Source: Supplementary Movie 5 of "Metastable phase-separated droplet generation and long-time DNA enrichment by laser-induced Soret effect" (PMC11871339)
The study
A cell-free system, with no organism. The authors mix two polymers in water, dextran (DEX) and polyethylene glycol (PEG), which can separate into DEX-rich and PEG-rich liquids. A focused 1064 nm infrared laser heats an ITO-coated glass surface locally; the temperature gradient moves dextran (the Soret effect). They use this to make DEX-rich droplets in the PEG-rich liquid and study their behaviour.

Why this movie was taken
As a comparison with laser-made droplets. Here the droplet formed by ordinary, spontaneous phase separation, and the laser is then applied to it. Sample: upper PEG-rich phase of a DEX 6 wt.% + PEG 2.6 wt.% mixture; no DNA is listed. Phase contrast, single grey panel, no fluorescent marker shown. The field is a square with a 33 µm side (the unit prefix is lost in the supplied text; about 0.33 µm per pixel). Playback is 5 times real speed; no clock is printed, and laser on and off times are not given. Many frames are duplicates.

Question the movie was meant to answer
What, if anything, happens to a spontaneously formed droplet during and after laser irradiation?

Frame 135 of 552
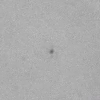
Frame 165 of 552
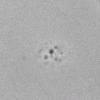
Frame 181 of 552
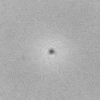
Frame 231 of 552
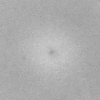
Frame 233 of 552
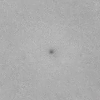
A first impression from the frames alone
Condensed dextran ratchets upward with each heating cycle. Seen: the central droplet is about 1.8 µm wide at the start, about 1.5 µm after the first exposure, then about 1.8, 1.9 and 2.2-2.3 µm. The measurements in the notes put cluster darkness about 25 frames after each exposure at 1.6, 1.9, 2.8 and 2.9 times the original droplet. Inference: each exposure draws in dextran faster than the unheated interval loses it, so the region remembers past heating. The small last step in cluster total may mean saturation. Exposure lengths differ and there is one droplet, so cycle number and cumulative heating are not separated.

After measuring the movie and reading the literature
One laser-heated dextran droplet regrows larger over exposures
In one movie of one droplet, the first laser exposure leaves about half the droplet's darkness, and after three later exposures the reformed droplet is darker and wider; most of the measured recovery happens while the laser is on, but whether the pauses also matter cannot be settled.

First, what cannot be shown. This is one droplet in one movie, with no dextran label and no run with equal heating but no pauses. Cycle number, total heating and elapsed time all rise together, so a ratchet that depends on cycles is neither shown nor excluded.

The droplet does change as the first reader saw, with limits. Its diameter at a fixed grey depth goes from 1.67 µm to 0.7-1.1 µm after the first exposure, then to about 1.7, 1.8 and 2.1-2.2 µm. Core darkness relative to the start is 0.51, 1.07, 1.43 and 1.81, rising in 3 of 3 steps. Cluster totals are weaker evidence: the first ratio is 1.5-1.6 or 1.04 depending on the threshold. Net signal including the bright halo does not rise at 25 frames; at 4 frames it rises to the third interval and then stops. Near-clipping makes the numbers ordinal. In the last step, merging of satellites could explain the larger core.

When does the recovery happen? After an initial fade the core darkens while the laser is on, in 4 of 4 long exposures and with all five background methods, though almost flat early on for the narrow core. About 86% of the narrow core's net gain lies within exposures. What happens across pauses depends on the window: the wide core restarts lower in 3 of 3, the narrow core restarts level or higher in 3 of 3. Cumulative laser time fits best for the wide core but only ties with elapsed time for the narrow one. My glow fit also misreads a nearly empty glow in Movie 4 by up to 800 units.

The most economical reading, at about 65%, is known Soret accumulation during heating, carried over between exposures. Movie 1 shows a dark domain growing in a single uninterrupted exposure, Fig 1d shows fluorescent dextran doing so, and Fig 2f gives slow loss at this composition. The mechanism in Movie 5 is inferred.

Movie 4 speaks against a general rule that repeated heating enlarges droplets: its 1 droplet fades to near noise in about 10 laser-on frames. Exposure lengths, and perhaps frame rates, differ between the movies.

The paper reports that this droplet was not lost. It does not mention that the droplet was first reduced, nor the later enlargement, in the text and figures I examined. The possibility that the final droplet is partly laser-collected replacement is worth a labelled experiment, but is untested here.

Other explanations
1. Pauses contribute (a true ratchet: condensed droplets made in the dark seed the next bout), about 15%. For: narrow core restarts at or above its previous end in 3 of 3 pauses, late slopes rise. Against: wide core restarts lower in 3 of 3; those restart minima come 20-36 frames into renewed heating, so even the narrow-core steps include heating; Movie 1 needs no pause.
2. Optical effect (halo, threshold, clipping, changing glow) as the whole cause, about 15%; as a partial cause, shown. For: net signal at 25 frames does not rise; glow-fit bias up to -801. Against: central width and early net signal rise; methods without a glow fit also rise in 4 of 4 exposures.
3. Regrouping by coalescence as the main cause of all steps, about 5%. For: in the last step core rises 27% while the cluster total rises 6% and satellites fall from 1.04 to 0.80, so it may explain that step. Against: from interval 1 to 2 the core doubles with unchanged satellites, and both rise to interval 3.
4. Focus drift, under 3%: fixed speck unchanged through frame 490.

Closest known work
PMC11871339 (source, opened) is nearest: same mixture and laser, accumulation in one exposure, satellites, slow loss. New here: only measurements over 4 exposures of 1 droplet.
PMC13261097 (passages opened): an ionic-liquid droplet grows during near-infrared irradiation and shrinks at lower power. Same: growth with irradiation. Differs: thermoresponsive liquid, optical trapping, one growth and shrink sequence in the passages read.
PMC4390863 (passages opened): laser tweezers move and fuse dextran/PEG droplets; no growth by heating.
PMC10383034 (listing only): laser heating forms and sustains a droplet via solutal Marangoni flow.
Seven searches listed no dextran/PEG repeated-heating result; they cover open-access titles and abstracts only.

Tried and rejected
My earlier statement that pauses add nothing and that total on-time fits best: withdrawn, because it holds for the wide core only and reverses or ties for the narrow core. Net darkness within 25 px as mass: falls toward or below zero in each interval. Satellite counts 6, 6, 8, 9: near the resolution limit, suggestive only. Raw centre darkness during heating: contaminated by glow. Absolute times: file frame rate unavailable. Movies 2 and 3 not opened (patterning; coalescence).

